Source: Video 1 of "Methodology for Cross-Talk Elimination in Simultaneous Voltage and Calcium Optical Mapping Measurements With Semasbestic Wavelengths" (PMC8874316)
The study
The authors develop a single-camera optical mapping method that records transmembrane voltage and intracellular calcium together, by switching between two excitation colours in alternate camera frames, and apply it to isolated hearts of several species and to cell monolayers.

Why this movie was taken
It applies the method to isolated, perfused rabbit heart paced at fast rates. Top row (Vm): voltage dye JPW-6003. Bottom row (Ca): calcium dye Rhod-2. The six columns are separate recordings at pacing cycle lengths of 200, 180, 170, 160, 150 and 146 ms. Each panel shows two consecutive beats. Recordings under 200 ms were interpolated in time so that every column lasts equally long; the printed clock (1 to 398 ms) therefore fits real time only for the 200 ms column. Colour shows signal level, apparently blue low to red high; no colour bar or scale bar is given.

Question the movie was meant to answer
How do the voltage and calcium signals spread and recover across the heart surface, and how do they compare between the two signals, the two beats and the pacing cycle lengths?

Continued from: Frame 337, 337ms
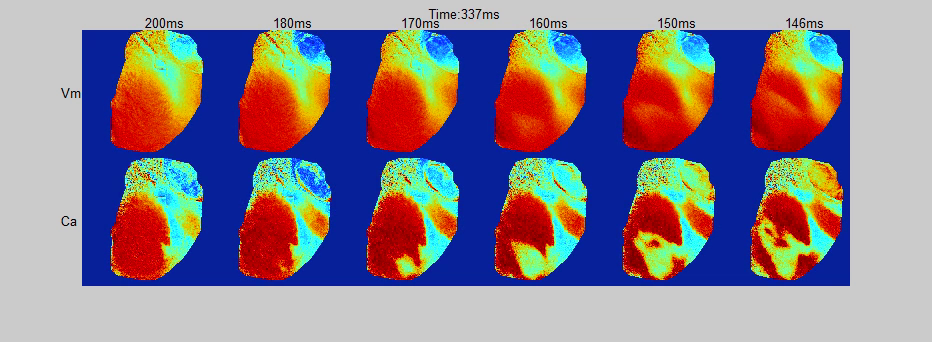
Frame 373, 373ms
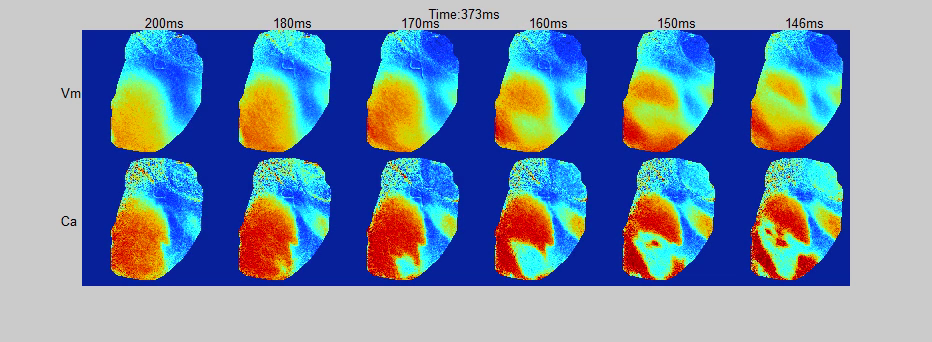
Repolarization now exposes differences in action potential duration that activation order cannot explain. At 150 and 146 ms pacing, the mid-ventricular band falls to intermediate voltage while strong-calcium cells nearer the base, which fired earlier, stay higher. At 160 ms the dip deepens over the apical weak-calcium patch. Later-firing cells recovering first should have shorter action potentials, strengthening the link with small transients, although mixed depths could still lower the optical signal. The match is incomplete: at 150 ms the apical margin stays depolarized even over weak calcium, probably because it fired last.

The near-flank streak approaches rest at every rate. Strong-release territories, mainly at slower rates, begin to lose calcium but less than voltage, while weak patches clear further with borders fixed.

The atria do not answer this beat at 200 ms: their voltage only declines up to 173 ms after the stimulus, well past the first beat's 137 ms delay. At 180 ms a response begins around clock 350 and peaks near 360 at less than half its first-beat height. At 170 ms the atria stay quiet past their first-beat delay. Retrograde AV block is therefore likely at 200 and 170 ms, with partial atrial activation at 180 ms.

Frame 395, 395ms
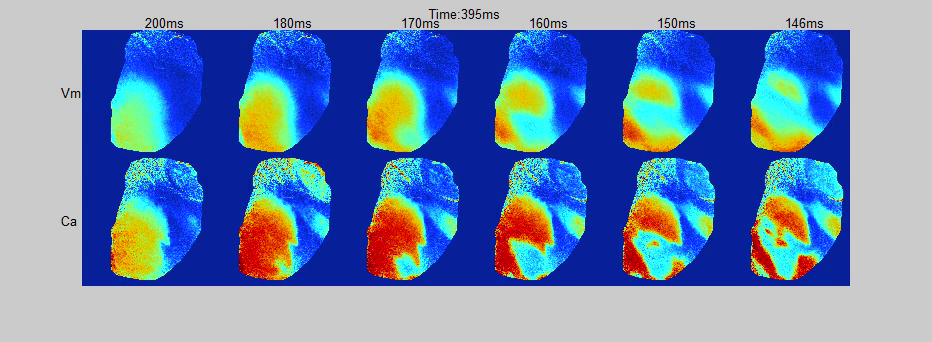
The ventricle nears its third stimulus with recovery ordered largely by the size of this beat's calcium release. At 200 ms the large-release far-side cells repolarize toward rest, and their Rhod-2 signal falls more slowly. At 160 ms and below, voltage drains further from the small-release bands and apical patches, while far-flank cells stay depolarized over high calcium. The calcium borders barely move. This end state reproduces the patchy residue at the movie's opening almost exactly, at every rate and in both signals, and differs strongly from the map before the second stimulus, as expected if the pattern repeats every two beats. The large-release cells have had least recovery time, so they should again be favoured for small release. The brief last-frame rise at faster rates is probably an interpolation effect.

At 180 ms, atrial voltage falls as atrial calcium doubles from its low before levelling off, confirming a small atrial response. At 200, 170 and 160 ms the atria remain quiet about 195, 166 and 156 ms after the stimulus, beyond their first-beat delays, so retrograde AV block on this beat is likely at all three rates. The two fastest columns remain too short to tell.

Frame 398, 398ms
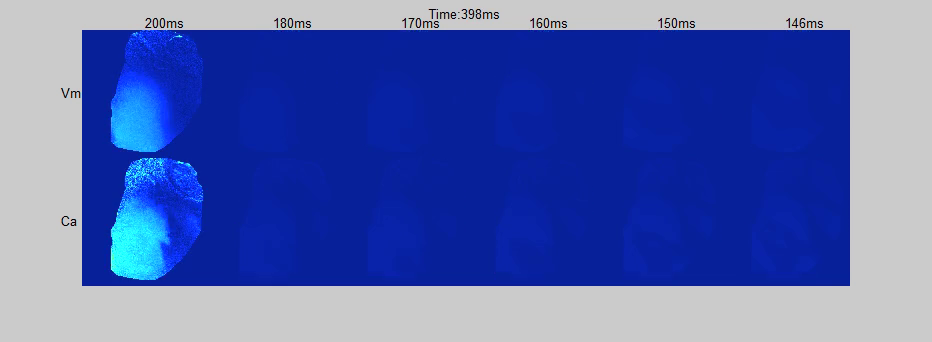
The heart probably did not change in these last 3 ms. Voltage and calcium collapse together in atria and ventricle, first at the five faster rates and then partly at 200 ms, whereas real calcium removal by SERCA and sodium-calcium exchange takes tens of milliseconds and lagged repolarization throughout. The patches also fade without their borders moving, so this is most likely an end-of-record filtering or interpolation effect, not synchronous recovery. The same effect probably inflated the preceding brief rise, but the small atrial calcium response at 180 ms was already complete before it.

The third stimulus is not shown, but the close match between the opening and closing residues implies that the first pattern returns every second beat. A closely related rabbit-heart study with the same dyes averaged at least 150 paced cycles into odd and even beats (PMC5655020); if that was done here, the two beats show a steady alternation rather than one chance pair. They support regionally opposite calcium alternans, already present at 200 ms and divided into more territories at 150 and 146 ms, with action potential duration largely following release size.

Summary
Each stimulus excites the basal half of the rabbit ventricle. Gap junctions carry the action potential apically, and it triggers calcium release from sarcoplasmic reticulum. On the first beat, voltage captured almost the whole ventricle by about 62 ms at 200 ms pacing, and by 72–78 ms real time (clock 99–104) at 146 and 150 ms. Release was patchy: by 120 ms it was strong along the near flank and, at faster rates, also in apical islands, but weak elsewhere. Repolarization moved apically, and the atria fired about 136–150 ms after the stimulus, probably by retrograde AV conduction.

The second wave began near 201–206 ms and met unrecovered apical cells at fast rates. From 246 to 337 ms, the outer near-flank wedge and the far side released strongly, while the near-flank streak and many former islands released weakly. By 395 ms, recovery largely followed release size and closely matched the opening frame. The final fade at 398 ms is probably an end-of-record processing effect.

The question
The movie answers this largely. Voltage spreads over the whole ventricle on both beats. At short cycles the first beat slows mainly across the fibres, and the second only in the apical half (57–104 and 236–301 ms). Calcium follows, but its amplitude divides along sharp borders. Comparing 120 with 294–337 ms, about 68% of the ventricle releases more on the second beat at 200 ms and only 7% less, whereas at 146 ms the split is about 40% each way. This supports spatially discordant calcium alternans. Voltage recovers before calcium, and action potentials lengthen where release grows (about 25 ms in the large-release territory at 200 ms). Nearly every site reaches full scale on one of the two beats, so strong and weak are relative to each site's own larger beat, and absolute amplitudes remain unmeasured. Matching opening and closing maps suggest a repeating two-beat cycle, but no third beat is shown.

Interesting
The near-flank calcium border keeps the same position across all six rates and both beats, while voltage crosses it smoothly, and the borders of the apical islands lie nearer the pacing site at faster rates. In models, moving borders indicate conduction slowing and fixed ones calcium instability (PMC3877395), so both may act here. Calcium borders steeper than voltage borders, and patterns that change with pacing site, are known from rabbit hearts (PMC5655020), which argues against purely anatomical anchoring. Moderate confidence. Moving the pacing site in this heart would test it.

The atria fire on the first beat at every rate, with lengthening delay, but stay quiet on the second at 200, 170 and 160 ms and respond weakly at 180 ms. This fits alternate-beat retrograde AV block, perhaps intermittent at 180 ms. In the study's other recording, the atria follow each beat at 350 and 300 ms but about every second beat at 170–140 ms. Moderate confidence; the 150 and 146 ms records end too early. Atrial and His-bundle electrograms would decide.

The zone of slow depolarization changes place between beats, from mid-ventricle on the first to nearer the apex on the second at 150 and 146 ms, broadly following small release. Incomplete recovery of sodium channels explains this better than fixed layers at different depths, and could favour conduction block and reentry. Moderate confidence. Microelectrodes would test it.

